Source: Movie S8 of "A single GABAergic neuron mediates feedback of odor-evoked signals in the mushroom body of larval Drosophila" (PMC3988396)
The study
The authors look for inhibitory neurons that innervate the calyx, the input region of the mushroom body (an olfactory memory centre), and examine their anatomy, contacts and activity in wandering third-instar larvae.

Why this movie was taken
It is part of recording activity in the larval APL, a GABA-containing neuron with branches in the calyx, when an odour is given. The view is of one calyx in a live preparation, on a spinning disc confocal (40x air objective). NP0732-GAL4 drives the calcium indicator GCaMP3 (brighter when calcium rises) in the APL; MB247-LexA drives GAL80 to prevent GCaMP3 expression in Kenyon cells, the mushroom body's intrinsic neurons. The stimulus is a puff of ethyl acetate. This is the false-colour version of Movie S7: colours represent GCaMP3 fluorescence intensity, not different markers; no colour key is given. Single panel. The general protocol is 2 s rest, 2 s odour, 2 s recovery; frame interval, exact puff frames and scale are not given for this file.

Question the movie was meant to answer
Does the calcium signal in the APL branches in the calyx change around the odour puff and, if so, when and where?

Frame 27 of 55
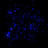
The larval calyx is where projection neurons bring odour information from the antennal lobe, releasing acetylcholine onto Kenyon cell dendrites. The APL, a large GABA-containing neuron, branches among these contacts. From larval electron microscopy, Kenyon cells synapse onto the APL in both calyx and lobes, while the APL synapses back onto Kenyon cells only in the calyx (PMC5856778); in adults, blocking APL output disrupts the sparse odour code (PMC8741211). GAL80 keeps the indicator out of Kenyon cells, so the signal should come mainly from the APL, though other NP0732 neurites could contribute.

At this moment the APL branches are coming down from a strong, calyx-wide excitation. GCaMP3 began to rise about frame 16, filled the calyx by frame 18 and peaked at frames 21 to 22, nearly doubling in the raw recording (Movie S7, background subtracted). About a third of that rise is left here, with signal over roughly half the calyx, so calcium is probably being cleared as Kenyon cell and other odour-driven input falls away. The brightest remaining spots, along one edge, coincide with foci that stay bright throughout the raw recording, probably varicosities or bundled branches. The response fits the ethyl acetate puff, but the puff is unmarked.

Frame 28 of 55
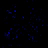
The APL branches keep clearing calcium after their excitation. Raw GCaMP3 falls to under a fifth of the rise reached at the peak, and the visible signal shrinks from over half of the calyx to about a fifth. Middle and margins dim together and the tissue barely moves, so this is the arbor's calcium falling rather than flicker or a shift of position. Extrusion pumps probably outpace calcium entry as odour-driven input declines; GCaMP3 itself lets go of calcium slowly, so the true calcium fall may be steeper.

The spots that persist toward one edge sit on foci that are also bright in the raw recording, and are probably varicosities or branch bundles with more indicator. A spot near the centre matches no such focus and could be noise.

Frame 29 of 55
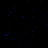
The APL branches are almost back to the fluorescence they had just before their excitation, with about 8% of the rise left in the raw recording. The smooth fall fits calcium being cleared after strong input; bleaching alone is too slow, since the calyx lost under 2% of its signal per frame before the response.

Most faint spots in the middle and on the far side have gone. Two neighbouring spots persist on the lowest focus of the usual edge, where the raw signal falls about one frame later than in the calyx as a whole. Branches there may clear calcium more slowly, or simply hold more indicator. The weak central spot lasts a second frame, but successive frames share averaged noise, so this does not make it a structure.

The puff is unmarked; the decline is the end of a response, not evidence that odour inhibits the APL.

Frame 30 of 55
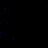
The APL response is over: raw GCaMP3 has returned to its level just before the rise across the calyx, and only about 1% of the calyx still shows signal in this false-colour view. The view appears to show only fluorescence above a starting baseline, so the dark middle means no increase, not branches emptied of calcium; the raw recording still shows them brighter than their surroundings.

One faint spot remains close to the lowest edge focus, the last part of the arbor to recover. Most other spots now lie outside the calyx outline and match no branch in the raw recording, so they are probably background noise. Local calcium entry should instead brighten connected branches for several frames.

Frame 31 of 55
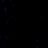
The APL branches stay near their level from before the excitation, with no new rise. The fall has not stopped: raw GCaMP3 slips about 4% further across the calyx, hidden here because the display shows nothing below its baseline. A small tail of calcium clearance would fit, but so would bleaching, which was already lowering the signal at up to 2% per frame before the response.

The brightest spot beside the usual edge, also seen in the last frame, lies just outside the calyx and is not one of its steady bright foci. It is probably background noise, which can last two or three frames because neighbouring frames appear to be averaged together. The few weak spots inside the calyx do not join along a branch.

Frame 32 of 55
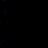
The APL branches show no new excitation, and the middle of the calyx is dark in this view. Their raw GCaMP3 still drifts down by about 4% over this frame, so the darkness hides a slow decline rather than marking a true calcium floor. Continued clearance or bleaching could cause it. Inhibition need not be invoked, because the signal is no lower than the fading before the response would predict.

The brightest spot near one edge fades and shifts slightly, while the other weak spots change in both directions. All of them now lie outside the calyx, so their turnover says nothing about local calcium in the APL.

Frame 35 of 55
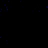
The APL branches settle after the response, with no second excitation over these three frames. In the raw recording the slow fall continues through frame 34 and then levels off, about 15% below the fluorescence just before the response. That shortfall could be mistaken for inhibition, but the pre-response fading would have taken the signal lower still, so bleaching is enough to explain it.

In the false-colour view the middle of the calyx stays dark. Marginal spots become sparser for two frames and then a scattering returns. Nearly all lie outside the calyx, toward the usual edge and the far margin, and none follows a branch. The rebound is therefore background noise, not the start of a response.

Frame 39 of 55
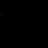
The APL branches show no second response. At frame 36, where the available raw recording ends, their fluorescence edges up by about 4% while the surroundings stay level, but this remains below what the false-colour view can show. It could be a small return of spontaneous calcium entry or a slight focus change, and one step cannot decide between them; nothing grows into a visible rise through frame 39.

The faint spots thin to almost none at frame 38, then a sparse scattering returns. Almost all lie outside the calyx, so they are background noise rather than calcium entering branches; a far-margin spot that lasts two frames is also outside.

The odour has probably ended by now, since the main response began 20 frames earlier and has fully decayed, but the puff time is unmarked. No off-response large enough to cross the display baseline follows.

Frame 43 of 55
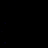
The APL branches show no new excitation, and the calyx itself stays dark in this view. Because the display cuts off everything below its baseline, this means only that GCaMP3 has not climbed back above its starting level; a slow decline, steady rest or weak inhibition would look alike.

A sparse scattering with a small cluster appears beside the usual edge in frames 40 and 41, then only about three faint spots are left. Nearly all lie outside the calyx outline. They favour that side perhaps because background there has changed less than in the calyx, so noise crosses the threshold more easily. Two spots hold their places over the last two frames, as expected when neighbouring frames share averaged noise.

The response thus leaves no visible after-rise here, which argues against a strong off-response in the APL branches.

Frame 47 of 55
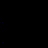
The APL branches remain without visible excitation, and no signal above baseline appears inside the calyx in these four frames. Faint spots nearly vanish at frame 44, return as a loose cluster beside the usual edge in frame 46, then weaken by frame 47. Their position just outside the calyx and their lack of connection make them background noise rather than a late or off-response. A lone brighter spot at the far margin in frame 45 is also outside the calyx and gone one frame later.

The cluster's return is too weak and too far from the branches to show whether APL calcium is falling, steady or slightly rising. A response like the earlier one would be unmistakable: that rise lit almost the whole calyx within three frames.

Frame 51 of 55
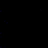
The APL branches show no delayed response, and the calyx holds no signal above baseline in any of these frames. One spot beside the usual edge brightens in frame 48 and is gone by frame 49; two weaker spots farther along that side come and go from frame 49 to 51, and faint signal persists at the far corner from frame 48 to 50. All of these lie outside the calyx, and two or three frames is how long noise should last when neighbouring frames are averaged.

They are therefore background rather than dim APL neurites. With the earlier excitation well past, the simplest reading is an arbor at rest, with bleaching keeping it below the display baseline; lingering weak inhibition would be hidden too.

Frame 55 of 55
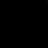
The APL branches end the recording without a second excitation. Faint spots almost disappear at frames 52 to 54, and by frame 55 a few separate ones appear beside the usual edge and at the far margin. Two touch the rim of the calyx, but they are no stronger than earlier noise, do not join along a branch and miss the calyx's middle, so they are not a late or off-response.

The recording as a whole therefore shows one event in the APL: a rise from about frame 16, a peak at frames 21 to 22, and a return to the pre-response level by about frame 30. Such a single transient fits excitation by the ethyl acetate puff, relayed through projection neurons and Kenyon cells, followed by calcium clearance. The relay is inferred from known wiring, and without a marked puff the link to odour rests on the experiment's design. Over the frames that follow, no sustained inhibition or rebound can be shown, since the display hides anything below baseline.

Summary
In the larval calyx, projection neurons bring odour input onto Kenyon cell dendrites, and the APL spreads GABA-containing branches among these contacts. Larval Kenyon cells synapse onto the APL in calyx and lobes, and the APL synapses back onto them only in the calyx (PMC5856778).

The APL branches respond once. GCaMP3 stays low until about frame 15, starts to rise at frame 16, fills the calyx by frame 18 and peaks at frames 21 to 22. In the raw version of the same recording (Movie S7) the calyx signal rises by about 80% over its level just before, background subtracted. It is halfway down by about frame 27 and back to that level by frame 30. The notes follow this decline and the quiet period after it.

No second rise is visible through frame 55. The calyx looks dark then because the false-colour view appears to show only fluorescence above a starting baseline; the branches still glow in the raw recording, available to frame 36. The marginal spots lie almost entirely outside the calyx and are probably background noise.

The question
Yes, calcium in the APL branches changes: it rises strongly and transiently across the whole calyx, so the APL is excited, not inhibited, in this trial. Small patches of calyx all reach half of their rise within about one frame of each other, and fall to half within about two, so no region clearly leads. The size is uneven, with the largest signals at foci along one edge and a patch on the opposite side.

The puff is unmarked and the frame interval unknown. If 55 frames spanned 6 s, the rise would begin at about 1.7 s, before the nominal odour onset, so the file probably runs longer. A later study of larval calyx neurons used 5 frames per second, with odour from 2 to 4 s (PMC10225628); at that rate the rise would begin near 3 s and peak near 4 s. The link to ethyl acetate is therefore likely but rests on the experiment's design. No large off-response follows; small changes below baseline would be hidden.

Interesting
First, the rise is nearly synchronous across the calyx, which could let the APL inhibit many Kenyon cells together. In adults, however, APL activity spreads poorly across the neuron (PMC7541083), so synchrony may instead reflect input arriving everywhere at once. Moderate confidence in the pattern, low in the cause; stimulating one part of the larval calyx while imaging the rest would test it.

Second, pentyl acetate in the same calyx (Movie S9) also excites the branches, in a similar spatial pattern, and the signal reaches half-decay about four frames after its peak rather than about six. The APL may thus be broadly tuned but differ in timing between odours. Low confidence, since this is one trial each, frame rates may differ, and the ethyl acetate rise also follows resting brightness, so the shared pattern may show where indicator is. Repeated trials normalised to a calcium-insensitive marker would test it.

Third, after the response the signal ends about 15% below its earlier level. That resembles inhibition, but the fading before the response, up to 2% per frame, predicts an even lower level, so bleaching is enough. Moderate confidence; a no-odour recording would test it.

